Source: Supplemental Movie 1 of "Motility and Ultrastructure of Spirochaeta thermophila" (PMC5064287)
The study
The authors examine the motility and cell shape of Spirochaeta thermophila, a thermophilic, strictly anaerobic spirochete, combining high-temperature light microscopy with electron microscopy. Spirochetes carry their flagella (endoflagella) inside the cell, between the cell body and the outer membrane.

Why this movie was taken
It is the overview recording of many cells in one field, at 65°C; the other movies show details. The strain is DSMZ 6192, grown anaerobically at 65°C. Cells are unlabelled, in a closed rectangular glass capillary on a heated light microscope under anaerobic conditions; which of the two heating set-ups was used for this movie is not stated. Single greyscale panel, 600 by 600 pixels, 402 frames. The printed clock runs from 14:23:09.80 to 14:23:22.15 (15 Oct 2012), about 12.35 s, or about 31 ms per frame. No scale bar is shown. The paper does not identify the round objects, rings and bright streaks in the field.

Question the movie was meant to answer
How do the cells behave at their growth temperature without oxygen, in terms of movement and body shape over time?

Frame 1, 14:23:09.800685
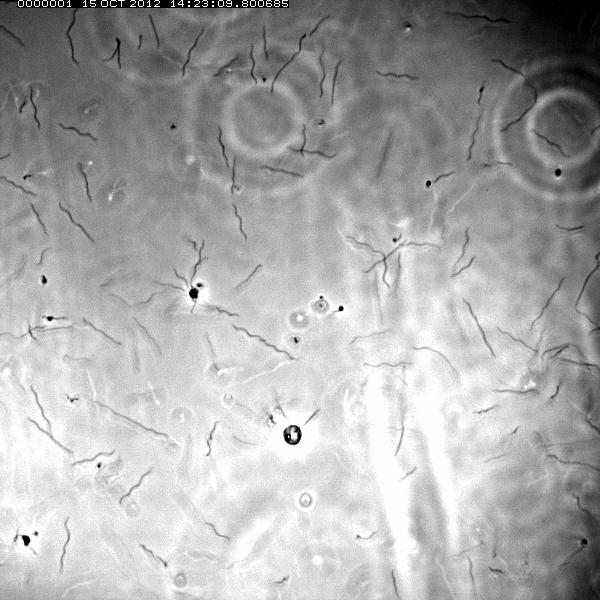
Each thin dark thread is one or more cells of Spirochaeta thermophila, an anaerobe that swims with motors hidden inside its own envelope. In spirochetes generally, endoflagella are anchored near both cell poles and run back along the cell body beneath the outer membrane. Ion-driven motors turn them, and because the filaments press against a flexible, coiled cell body, their rotation rolls and bends the whole cell. Shape and propulsion are therefore coupled: swimming, flexing and reversing depend on how the motors at the two ends are coordinated. The movie tests what this machinery does at 65°C without oxygen, conditions that should let the cells energise their motors.

At the start, the population is mostly slender and intact, but not uniform in shape. Many cells have a regular wave, as expected of a coil seen from the side, while others are nearly straight or gently bent. Some threads are much longer, probably cells close to division or joined end to end. Cells lie in many orientations and at different depths, and several radiate from a dark particle, suggesting attachment by one end. The small round bodies could be rounded cells, vesicles or debris. One frame cannot show which cells are actively moving.

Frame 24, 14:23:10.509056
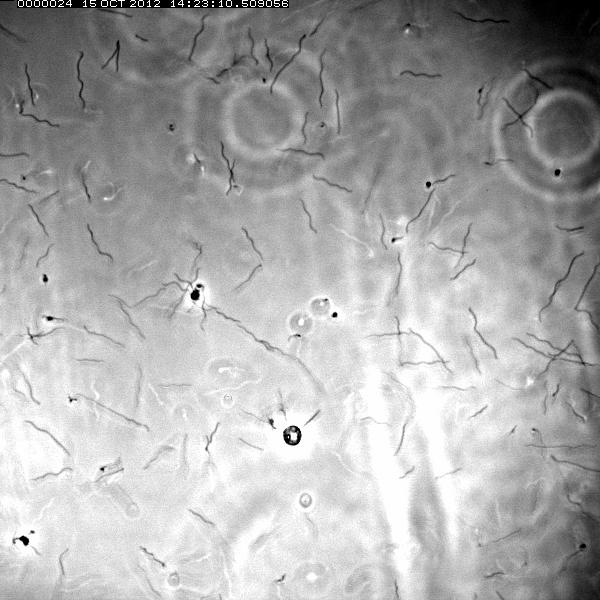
The motors are running: within about 0.7 s, many free cells travel a substantial fraction of a body length or more, while others barely advance. Cells slide in different, even opposing directions while several large particles stay nearly in place, so swimming explains this better than bulk flow or Brownian drift. Moving cells largely keep their slender, wavy form, as expected if endoflagella roll the coil and its turns push against the fluid.

Cells clustered at the central particle instead bend and swing their free ends while their inner ends stay near it. This strengthens the earlier reading of attachment at one end: rotation that would propel a free cell probably becomes flexing and lashing. Near this cluster, wavy threads thicken and shorten, then form a longer, nearly continuous line; cells overlapping and sliding past one another could explain this better than stretching. Which pole leads, and whether cells reverse, remains unresolved.

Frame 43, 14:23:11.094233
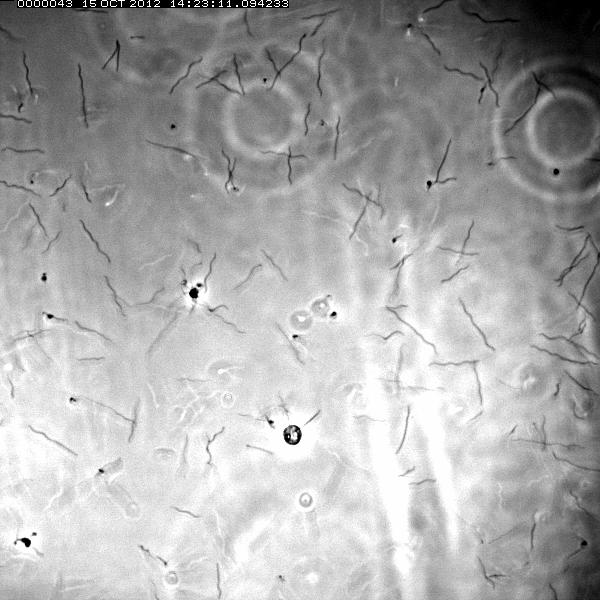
The apparent long thread beside the central particle resolves into separate cells, supporting the earlier reading of overlap rather than stretching. Within about 0.6 s its parts draw apart, leaving a short wavy cell near the particle and another lying obliquely farther out. As they part, a cell near the particle bends into a hook, then straightens again within about 0.3 s. Bends this brief and reversible suggest an elastic cell body loaded by its endoflagella, probably when one end is held or obstructed.

A small cell beside the dark ringed body behaves differently. Its shaft stays nearly in place while its hooked free arm sweeps from one side, across the tip, to the other in about 0.3 s, narrowing midway to a ring or dot that lies clear of the shaft. The arm therefore probably circles around the shaft, pointing along the line of sight at the dot. In *Leptospira*, gyration of bent cell ends is driven by the endoflagella [PMC7225975]; something similar is plausible here.

Free cells continue to travel lengthwise: one slides roughly two-thirds of its length away from a neighbour that barely moves, again arguing against bulk flow. Its wave becomes less distinct as it goes, so swimming and shape may change together, although axial rolling or a change of depth could also hide the wave. No clear reversal can be followed yet.

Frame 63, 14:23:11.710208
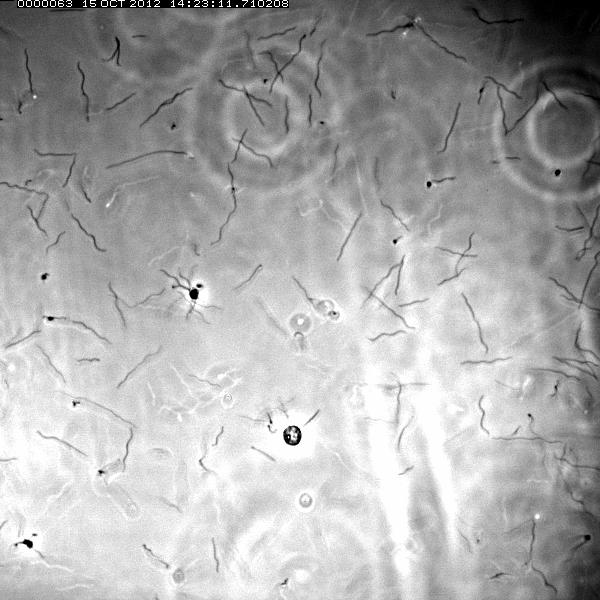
Swimming cells keep making sustained runs, and one now leaves the central particle. A wavy cell lying close beside it slides outward by roughly its own length in about 0.6 s. Cells near the particle are therefore not all firmly held: this one either let go of a weak attachment or was only passing. Others still radiate from it, and their arrangement shifts as they bend.

Another free cell runs lengthwise in one direction for about a body length, reaching the ringed bodies while its neighbour barely moves. Such directional progress suggests that its two sets of endoflagella stay coordinated, although their rotation is not visible.

One gliding cell loses its wave and looks almost straight within about 0.2 s; rolling or tilting could mimic this. Beside the dark ringed body, the held cell's hooked arm sweeps round again in the same sense: it points to one side, passes the tip, becomes a dark dot beside a shaft that stays in view, and returns as a hook. The dot is therefore the arm seen nearly end-on, not the whole cell rolled up, and the repeat supports motor-driven gyration of a held cell. No clear reversal is resolved.

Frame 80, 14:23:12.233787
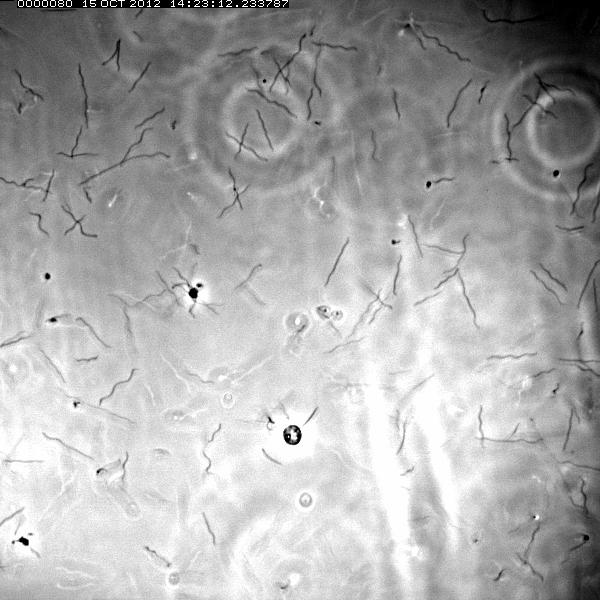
A swimming cell can pass close to other objects without losing its heading. The cell that had reached the ringed bodies slips past them, so within about 0.5 s its thread emerges on their far side. As it passes, the smaller ringed body and the dark body next to it turn from an oblique to a nearly side-by-side arrangement without being carried off. Contact, or fluid dragged along by the cell, could help turn them. However, the two had already been shifting against each other before the cell arrived, so drift or other cells held to them could be responsible instead.

Another cell, nearly straight, slides about half its length along its own axis. An obvious wave is therefore not required for progress, although a shallow coil seen at this resolution could still be rolling.

Beside the dark ringed body, the held cell's arm goes from hook to dot and back to hook in about 0.5 s, while its shaft stays in view beside the dot. Such a regular return to the same shape fits an arm circling under its own motors. Cells on the central particle also keep flexing. Neither swimmer visibly reverses.

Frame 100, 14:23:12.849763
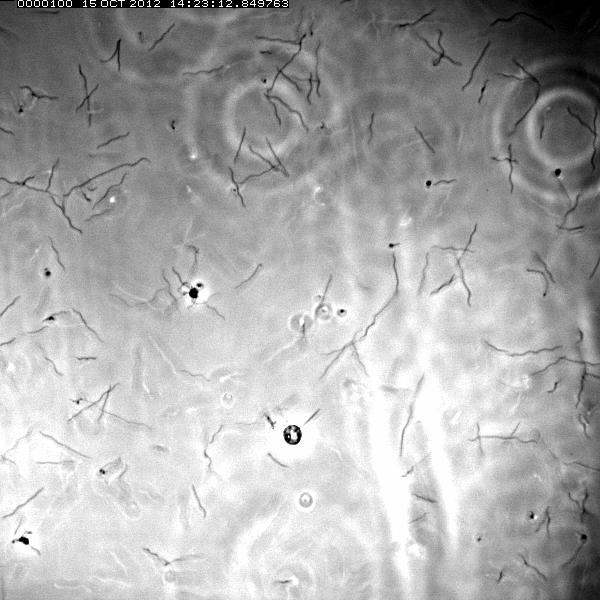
A swimming-length cell away from any visible particle now bends sharply, so strong flexing is not limited to cells stuck to debris. It lies beside a roughly parallel neighbour, stays only gently wavy for about 0.4 s, then curves into an arch across that neighbour within about 0.2 s. In other spirochetes, such as *Borrelia*, flexing occurs when the motors at the two ends stop working in opposite senses. A similar loss of coordination could be at work here, but contact with the neighbour could also buckle an elastic cell.

Other cells keep running. A wavy cell slides steadily lengthwise by about a third of its length, and another enters from the field edge past a dark particle that stays put. The first cell then seems to lengthen at its rear, but a fainter thread had already appeared there, so a second cell moving into line or focus is likelier than stretching. No reversal is clear.

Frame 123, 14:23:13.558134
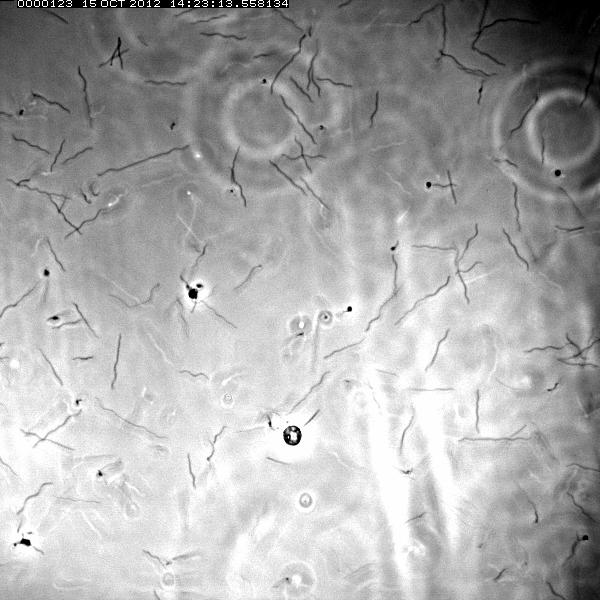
A swimming cell now reverses. The wavy cell that had been sliding steadily lengthwise advances by about another third of its length and stalls. Its rear end bends sharply twice within about 0.15 s, and by the end the cell has begun to slip back along the same axis without turning round. In spirochetes, the motors at the two ends are thought to drive swimming by turning in opposite senses and to reverse it by switching together [PMC7225975]. The brief bend fits ends momentarily out of step, although the cells it meets ahead could also have stopped it.

Other swimmers hold steady runs. One apparent long thread was two cells in line: the upper slides away by about its own length in 0.7 s at a nearly constant rate, while the lower stays put. A third cell, nearly straight, glides crosswise past them.

Nearby, a dark cell shortens within about 0.3 s, draws into a compact dot and then gives way to a pale, wavy line. It probably tips end-on and leaves the focal plane, where defocus inverts its contrast; curling before it leaves focus is also possible. Some bright streaks are therefore probably living cells at other depths.

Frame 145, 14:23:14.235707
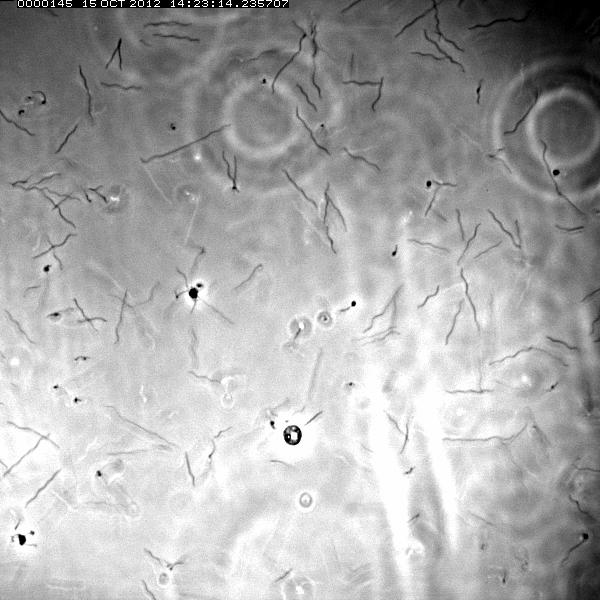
Motors in long threads can drive them as a single unit. A nearly straight thread, almost twice the usual length, slides about half its length along its own axis in 0.7 s without changing length or breaking up. That favours one predivisional cell or a firmly joined pair over chance alignment, and its motors must be working in concert.

The wavy cell that had stalled now runs back along its old track by about three-quarters of its length at a fairly steady pace. A run this long cannot be elastic recoil, so the cell truly reversed: it exchanged its leading and trailing ends without turning round, as expected if the motors at both ends switched.

At the angular dark particle, short threads that look attached shift position, and the particle itself changes outline, mostly in the last 0.2 s, while hardly moving from its spot. Attached cells probably twist or tip it, although Brownian turning is possible. A neighbouring wavy cell straightens as it moves off. Elsewhere, another cell seems to shrink to a dot, again consistent with tipping end-on.

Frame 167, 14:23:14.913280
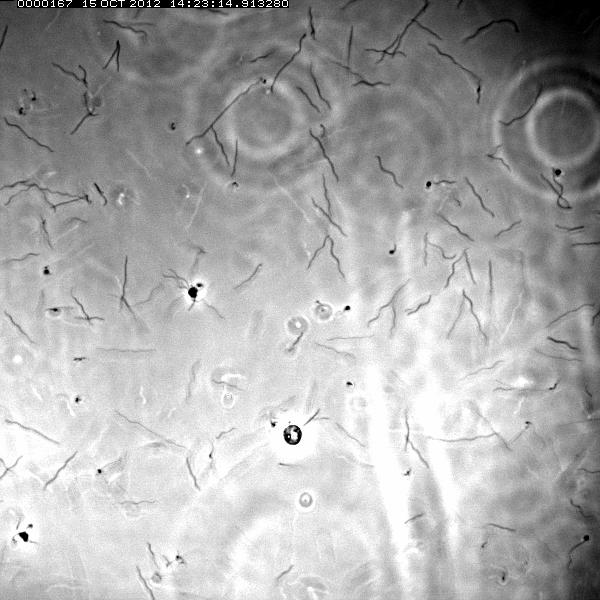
Attached cells transmit motor force to their anchors, while free cells keep swimming. A cell held at one of the paired ringed bodies swings through oblique, nearly crosswise and nearly lengthwise positions in about 0.6 s, yet that body hardly moves. The other ringed body stays in place at first, then shifts about half its diameter in the last 0.2 s as a short curled thread becomes distinct at its edge. A cell pushing or pulling it is the likely cause, since its partner does not drift. The angular particle also turns further, and the threads around it shift, supporting the idea that attached cells twist it.

Two neighbouring wavy cells slide the same way for most of a body length, then diverge, while oblique cells beside them barely advance. This agrees with self-propulsion, perhaps with fluid coupling between the pair. The long thread, apparently the same one, advances about half its length and changes heading with a slight bend, so it is steerable rather than rigid. No clear reversal is seen.

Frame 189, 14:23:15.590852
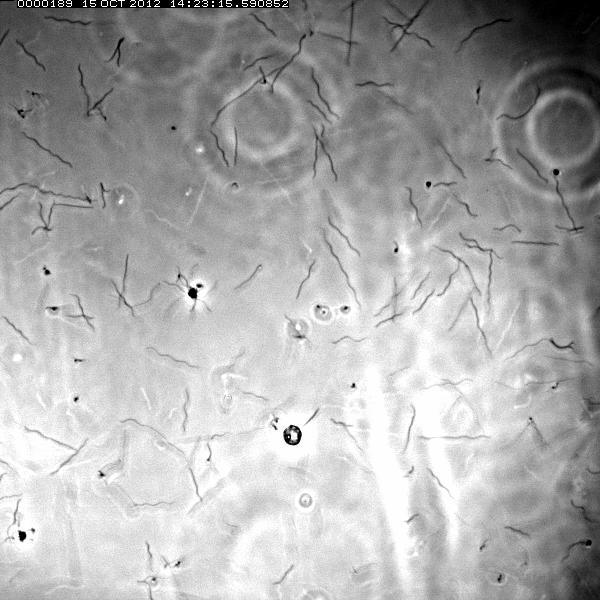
Swimming cells steer independently even when crowded, each driven along its own axis by its own endoflagella. Two wavy cells that met tip to tip in an inverted V slide apart, one advancing about three-quarters of its length in 0.7 s. In the denser group alongside, two oblique neighbours slide the same way while a third slides across their heading and an upright cell stays nearly in place. A flow would carry them all together. A nearly straight cell also glides in without bending.

Below the ringed bodies, the upper of the two cells that had slid in together now slows to a stop. It turns wavy for an instant, straightens, and becomes strongly wavy again in the last 0.1 s with little net travel. Motors at its two ends may no longer be working together, although rolling or tilting could also alter the visible wave. The thread held at one ringed body shortens to a stub, then a dark dot at about 0.5 s, and lies crosswise by the end, so it probably tipped near end-on and swung back.

The angular particle turns again as a wavy thread appears beside it, which fits cells twisting it, although the thread could have come into focus rather than swum in. No clear reversal is resolved.

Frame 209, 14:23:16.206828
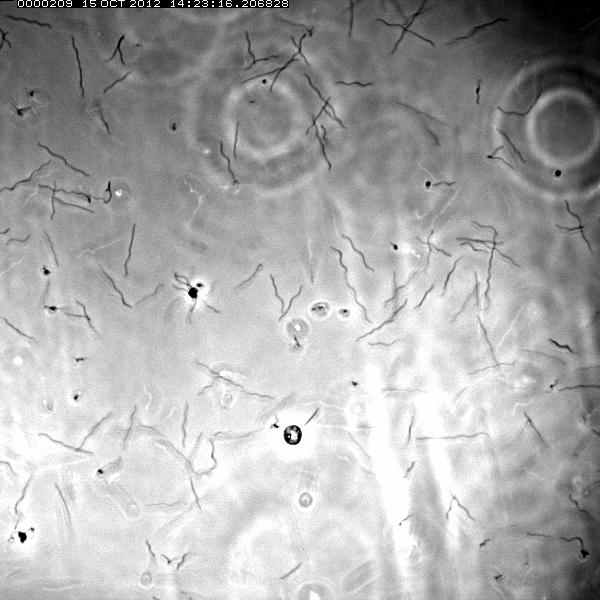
A swimming cell reverses by way of flexing. The cell below the ringed bodies had arrived by sliding toward them and then stopped. For about 0.4 s it alternates among arched, wavy and nearly straight forms, changing within a few hundredths of a second, with little net travel. It then slides most of a body length in about 0.2 s, wavy again, back the way it came. In spirochetes, motors at the two ends turning in the same sense are thought to twist the cell without propelling it, while opposite senses drive a run [PMC7225975]. The sequence of run, flex and opposite run therefore probably reflects the two ends switching at different times, though release from a weak surface contact could contribute.

Elsewhere, cells meeting in a V pull apart along different headings. Another swims in toward the reversing cell from the opposite side, forming a new V beside the ringed bodies, so such contacts look transient. The smaller ringed body of the pair abruptly looks flattened, with a dark thread across it. A cell overlying or tipping it is a likely cause, although deformation cannot be excluded.

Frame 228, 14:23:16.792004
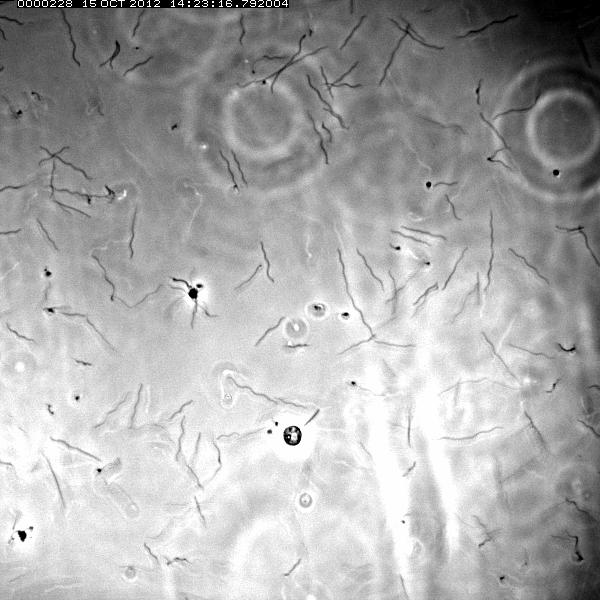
Swimming cells come apart from crossings by driving off along their own axes. In a crowded crossing, one nearly straight cell slides out by more than a body length in 0.6 s while another slips out the opposite side and the upright cell they crossed moves only slightly. The V beside the ringed bodies also opens. Its incoming limb slides on along its heading, while the cell that had just run back travels a little farther, straightens within about 0.15 s and then stays nearly in place. This supports brief overlap rather than adhesion, and it shows that a run can end as abruptly as it began. Neither cell turns back here.

A wavy cell leaving the crossing curves as it goes, turning from nearly crosswise to nearly upright within about 0.3 s without stopping. Uneven drive or bending between its ends could steer it, though a push from neighbours is possible.

The short cell at the ringed body shrinks from a line to a dot and back within about 0.2 s, as expected of a held cell tipping repeatedly under its own motors. The wavy thread beside the angular particle has gone while the particle stays, so it was probably passing.

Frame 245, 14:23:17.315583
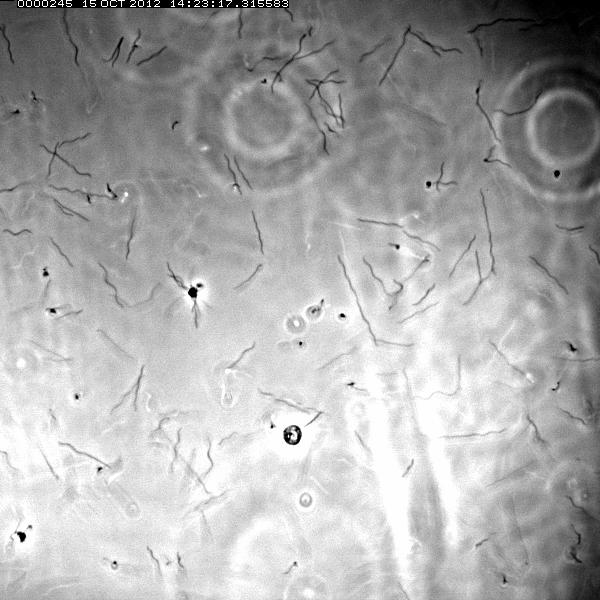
Free cells keep running on sustained drive, while held cells spend the same motor force on bending and tipping. The cell beside the paired ringed bodies glides away along its own axis at a nearly steady rate, covering about a body length in 0.5 s. On the central particle, one cell's free part goes from a sharp bend to a straighter course within about 0.2 s. Below it, two splayed cells close up until they almost overlap. Their own motors probably swing them together, perhaps helped by the fluid each moves.

The short cell at the ringed body shrinks from a line to a dot again, but now stays that way for about 0.2 s, so it can remain tipped nearly end-on. The flattened ringed body looks rounder as its dark thread swings obliquely, favouring an overlying or tipping cell over lasting deformation.

Elsewhere, an apparent long thread shortens by about a third as one end advances and the other barely moves, probably two cells sliding into overlap. No clear reversal is resolved.

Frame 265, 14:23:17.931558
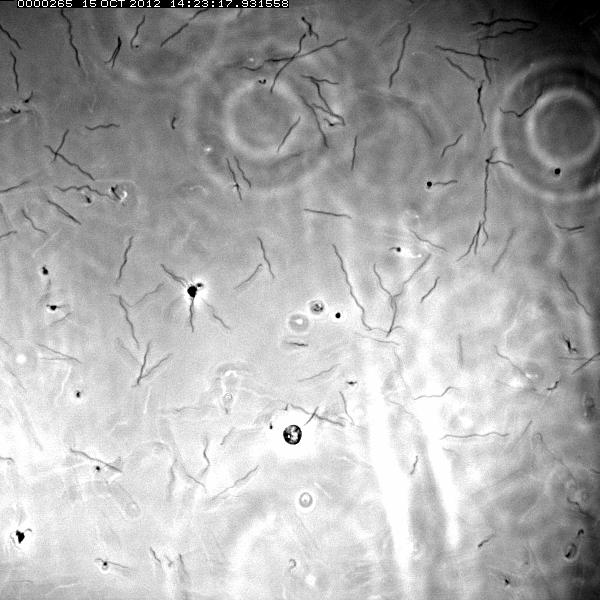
Attached cells keep converting motor force into repeated swinging and bending. Below the central particle, the two cells that had nearly overlapped separate again: one curls into a brief hook at about 0.2 s, then swings away and extends obliquely over the next 0.3 s. Straightening and settling into the focal plane probably explain its added length. The short cell at the ringed body leaves its dot form, first as an oblique stub and finally as a crosswise line, strengthening the end-on tipping reading. Its neighbouring ringed body looks round once the overlying thread disappears, further weakening lasting deformation.

Free cells stay well driven. One nearly straight cell slides out of an apparent long thread by about its own length, while a fainter cell remains behind, so the thread was two cells. Beside the dark ringed body, another advances for about 0.3 s, then slows where it crosses a short cell; obstruction is possible, though its paling rear suggests tilting too. No clear reversal is resolved.

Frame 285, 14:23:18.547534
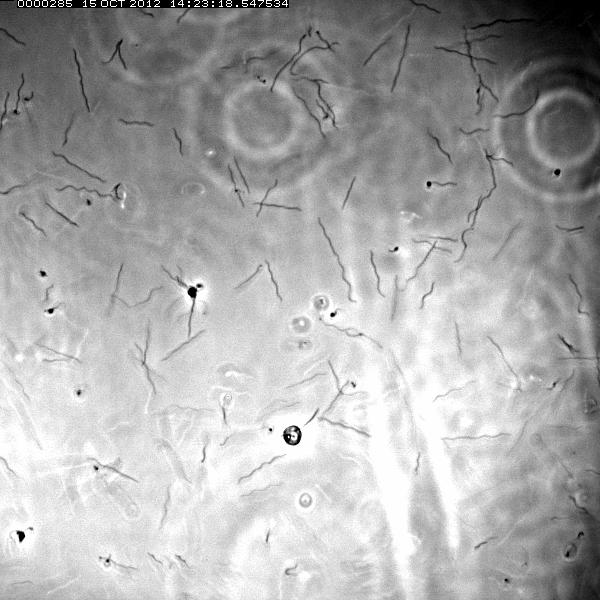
Attached cells can pass through several bending and tipping states within 0.6 s. On the central particle, the oblique cell's free part waves, then hooks by about 0.3 s. It draws back toward its neighbour over the next 0.2 s and is no longer distinct at the end, so it probably tipped out of focus or swung into overlap rather than detached. The short cell below the ringed bodies goes from line to stub and back to line in about 0.1 s, hooks, and straightens again by about 0.3 s. It then narrows to a dark dot for about 0.1 s and reopens as a pale hook. Such irregular cycling, which Brownian motion would explain poorly, suggests motors driving an anchored elastic cell; active switching of their rotation is possible but not shown.

Free cells spend the same drive on progress. A nearly straight one glides steadily by about its own length in one direction, and another leaves a V by about two-thirds of its length. A wavy cell swims in to the small dark body beside the ringed pair. No clear reversal is resolved.

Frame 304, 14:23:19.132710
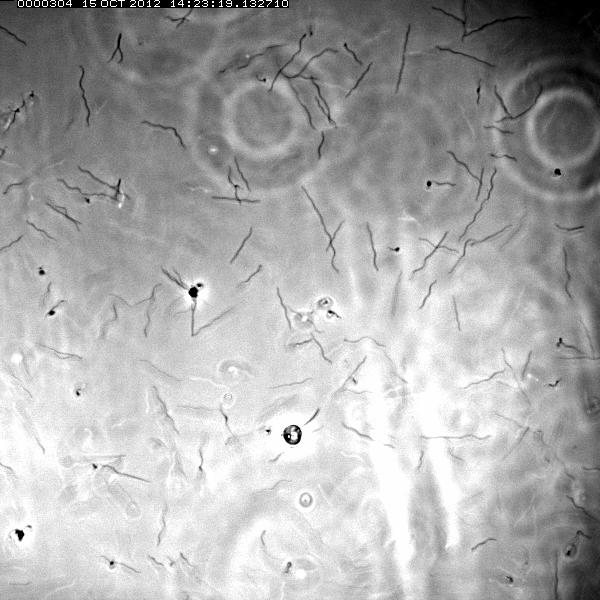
Free cells keep driving out of crossings along their own axes, each on its own heading. Within about 0.6 s, the two nearly straight cells crossed above the central particle part: one slides crosswise by about its own length and the other leaves obliquely by somewhat more. Nearby, a short cell glides into a crossing with a long wavy cell that advances about a third of its length the opposite way. Opposed runs through the same fluid again require self-propulsion.

Below the central particle, a free cell slides outward past the tip of the attached cell, which barely moves, making a V that is only a chance alignment. One limb of another V swims steadily to the lower ringed body. As it arrives, a second cell slides across that body from the far side, and the body loses its round outline within about 0.1 s; overlap therefore explains the change better than deformation. A third cell lies just below and slides up toward the same body, so three swimmers on different courses converge there.

The short cell beneath goes from dot to hook to line in about 0.3 s, then stays extended, so its flexing is intermittent. No clear reversal is resolved.

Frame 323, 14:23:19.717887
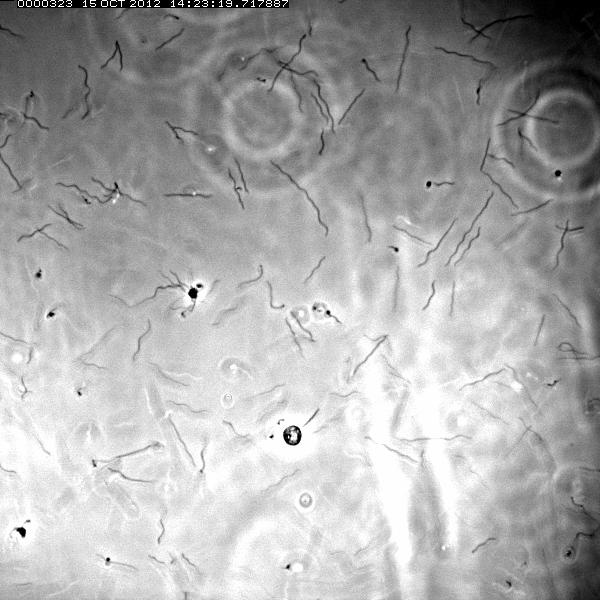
Swimming cells pass through a tight three-way crossing without stopping or turning back. At the lower ringed body, the cell that had arrived from the V keeps its heading and slides past the edge by more than half its length in 0.6 s. The second cell, which had entered across the body from the far side, emerges alongside it and runs on outward, while the third slides past both in the opposite sense to the first by about two-thirds of its length. Because threads enter and leave together, the emerging cell could be mistaken for the arriving one backing out, yet each keeps a steady course. As it clears the body, the emerging cell curls its trailing end into a hook, probably an elastic bend driven by its own motors.

On the central particle, the attached cells move independently. Those bunched on one side spread into a fan within about 0.3 s, while the straight one below bends, waves and ends as a compact curl, perhaps partly tipped. The free cell at its tip moves clear, confirming a chance alignment.

Elsewhere, the long wavy cell and its short crossing partner keep sliding in opposite directions until they separate, a sustained run for both. No cell is seen to reverse here.

